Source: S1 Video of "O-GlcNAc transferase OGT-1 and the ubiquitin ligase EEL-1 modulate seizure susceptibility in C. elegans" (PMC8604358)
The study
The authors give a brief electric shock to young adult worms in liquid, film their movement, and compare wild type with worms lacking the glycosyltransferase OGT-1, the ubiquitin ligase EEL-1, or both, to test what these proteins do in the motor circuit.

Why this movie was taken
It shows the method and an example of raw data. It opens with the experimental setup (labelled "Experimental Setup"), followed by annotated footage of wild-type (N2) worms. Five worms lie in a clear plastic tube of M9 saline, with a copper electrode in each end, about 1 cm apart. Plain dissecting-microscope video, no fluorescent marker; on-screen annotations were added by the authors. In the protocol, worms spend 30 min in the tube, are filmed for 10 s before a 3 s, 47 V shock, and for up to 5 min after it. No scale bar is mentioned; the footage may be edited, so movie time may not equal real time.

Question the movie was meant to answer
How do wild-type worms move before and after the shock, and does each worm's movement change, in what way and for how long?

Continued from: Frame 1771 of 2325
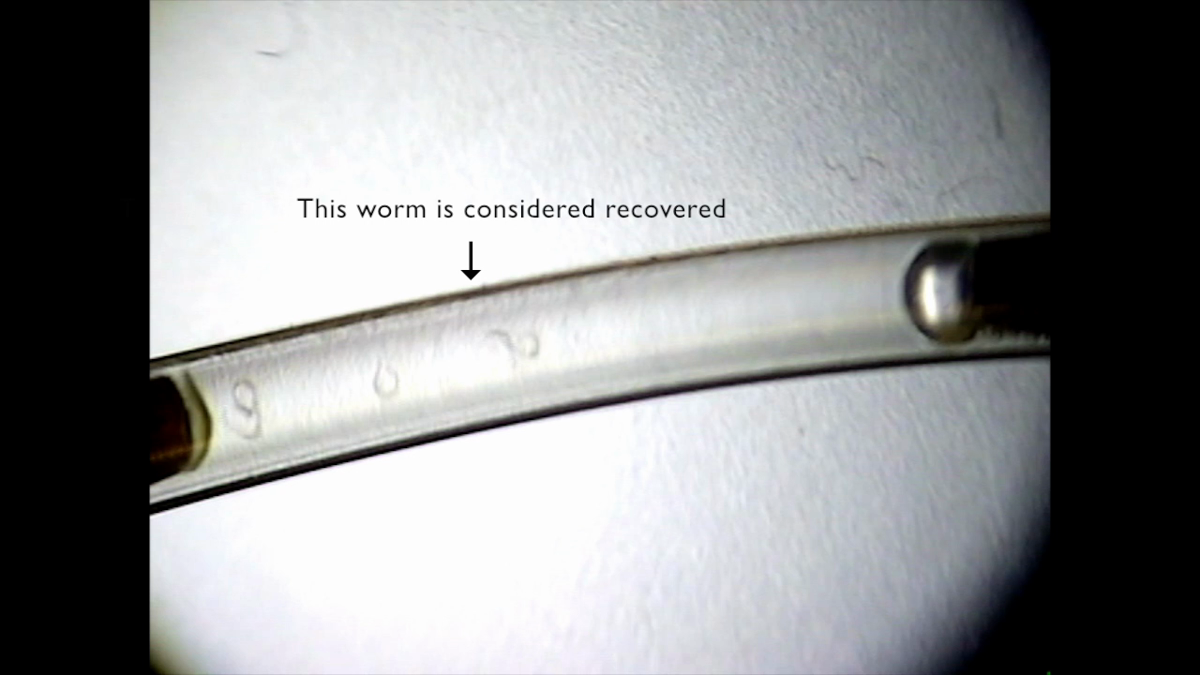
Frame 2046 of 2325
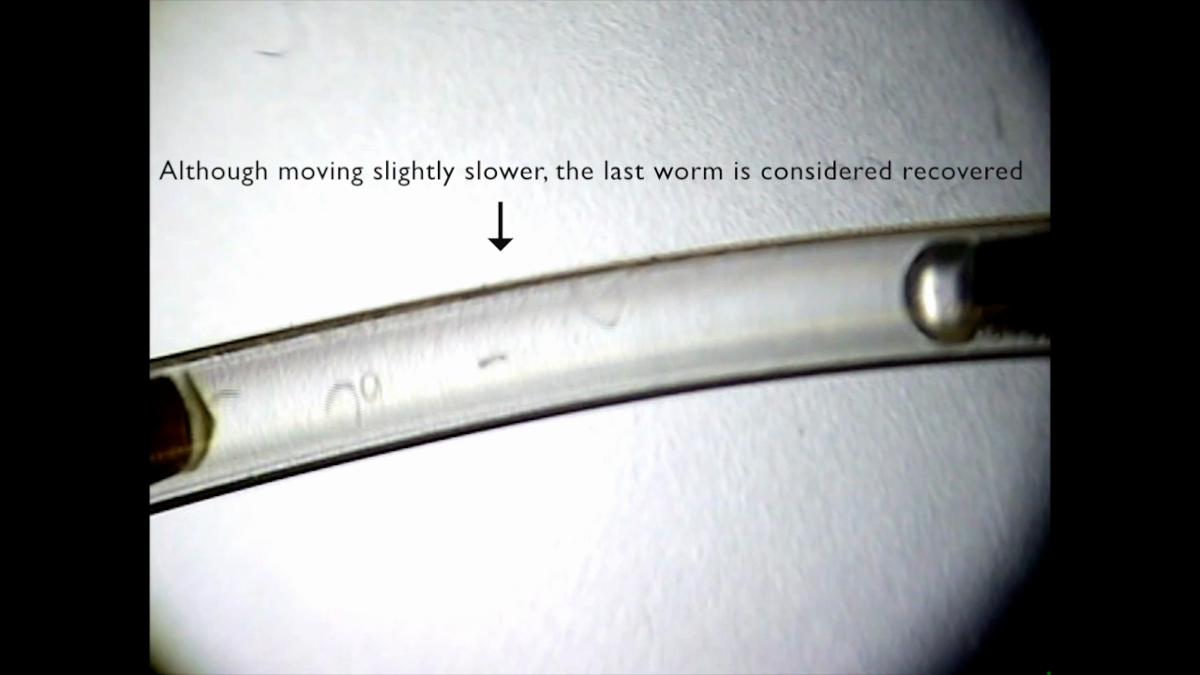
The fifth and last worm regains swimming by the authors' scoring, from about frame 1993, so in all five the disruption was reversible. They call it "slightly slower", and its bends bear this out: from about 1890 to 1990 the marked worm passes through arches, rings and opposite curves at roughly 25–35 frames per cycle, against 16 before the shock. The circuit can thus alternate dorsal and ventral contraction before it regains full speed. Weak inhibition could produce this, since impaired GABA transmission lowers swimming frequency in other work [PMC7986531], but tired muscle could too. Its short rod at 2046, after a long one at 2000, is probably a body tilted out of view, not contraction.

Recovered worms nearer the clean electrode change between arches, curves and rings.

The last mark sits over the fourth worm in line, not the farthest. The two far worms overlapped from about 1733 to 1850, so my order by distance from the electrode is unreliable for them. From first gas to this mark takes about 31 s at 30 frames per second, close to the 33 s average reported earlier for wild type [PMC5036823].

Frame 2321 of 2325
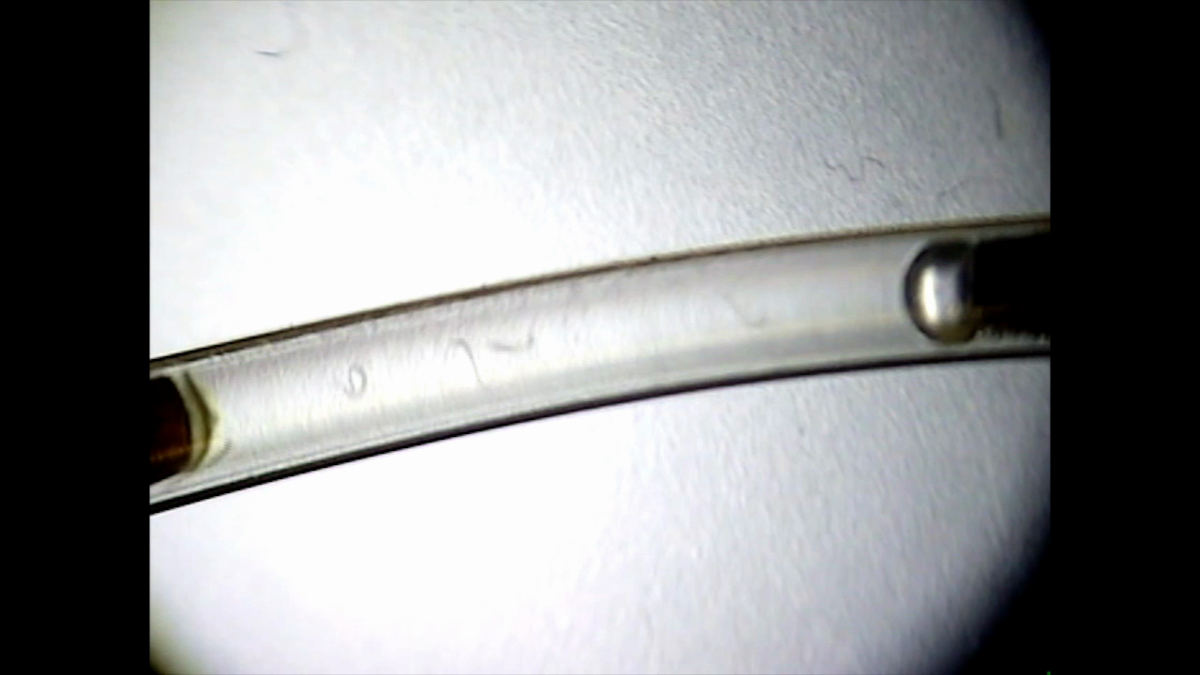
The worms' motor circuits stay in the recovered state, with no renewed arrest in any worm that can be followed. The last-scored worm, a short rod at 2046, shows longer curves again by about 2090, which supports tilt rather than contraction. Between about 2125 and 2149 it goes from arch to U and back to arch, a cycle near 24 frames, so it still seems slower than the baseline 16. Its neighbours pass through S-shapes, arches and rings; once they cross, their identities are uncertain.

The farthest worm advances steadily toward the gassed electrode while another stays beside the clean one until it is barely visible there. Bulk flow would tend to carry both, so the traveller's bends are probably producing thrust, a sign of head-to-tail coordination. The unchanged bubble argues against current steering it.

Overall, these wild-type worms went from alternating bends, through arrest while gas evolved and a phase of one-sided bending, to staggered recovery. That suggests a temporary loss of excitation–inhibition coordination without lasting damage, although movement alone cannot show which synapses or muscles limited recovery.

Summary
*C. elegans* swims by alternating contraction of dorsal and ventral muscle: cholinergic motor neurons excite one side, while GABAergic neurons, driven by them, relax the other. After the apparatus and captions, the worms swam from frame 871 to about 1061, reversing a bend about every eight frames (near 1.9 full cycles per second at 30 frames per second). Gas at one electrode marked the shock from about 1069 to 1131. Over nearly the same frames alternation stopped and bodies only crept between straight, hooked and kinked postures, probably because pulsed current excited neurons or muscle without normal timing. Movement returned at about 1125–1133. One worm alternated again by about 1160, while others held one-sided loops and hooks for 2–3 s at a time. The authors marked two worms recovered from about 1285, a third from 1489, a fourth from 1717 and the last, "slightly slower", from 1993. These correspond to about 7, 14, 22 and 31 s after first gas. No worm that could be followed arrested again by 2321. Arrest matching the gas suggests current held the circuit directly; recovery outlasting it by many seconds favours slow resetting of synapses or circuit activity.

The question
The movie largely answers it. Wild-type worms alternate bends before the shock (871–1061), lose that rhythm for about 2 s while gas evolves (to about 1125), then bend unevenly, and are all scored as recovered by about 1993. One-sided bending is supported where a worm that had alternated kept bending to one side, as in the worm nearest the clean electrode (1129–1201) and the third worm (1329–1369). Held coils alone are weaker evidence, because they also occurred at baseline and after recovery. The last worm cycled about every 25–35 frames around its mark, against 16 before. Postures run on without an evident cut, but gas lasted about 2.1 s rather than the stated 3 s, so absolute times assume 30 frames per second. Bodies overlapped, and recovery times rest on the authors' marks. One tube of wild type cannot show what OGT-1, EEL-1 or GABA contributes.

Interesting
1. The worms recovered at different times, those nearest the clean electrode, probably the anode, first. Local field, orientation or chance could explain this. Confidence is low, since worms crossed. Reversing polarity and tracking each worm's position and orientation across many tubes would test it.

2. The arrested worms were hooked and kinked, not uniformly rigid or limp (1081–1117). Muscle regions may be driven unequally, perhaps because each cell's polarization depends on its angle to the field. Confidence is moderate for the postures, low for the cause. Muscle calcium imaging during shock, with and without cholinergic transmission, would separate direct muscle drive from neuronal drive.

3. The clean electrode's edge became pitted during the shock (by 1101), and a dark rim then spread outward from it (about 1145–1901), probably copper dissolving and its products diffusing, so nearby worms may meet copper ions. Confidence is moderate for the change, low for its chemistry. The nearest worms' early recovery argues against strong acute toxicity. Measuring copper, using platinum electrodes, or placing unshocked worms in shocked saline would test it.

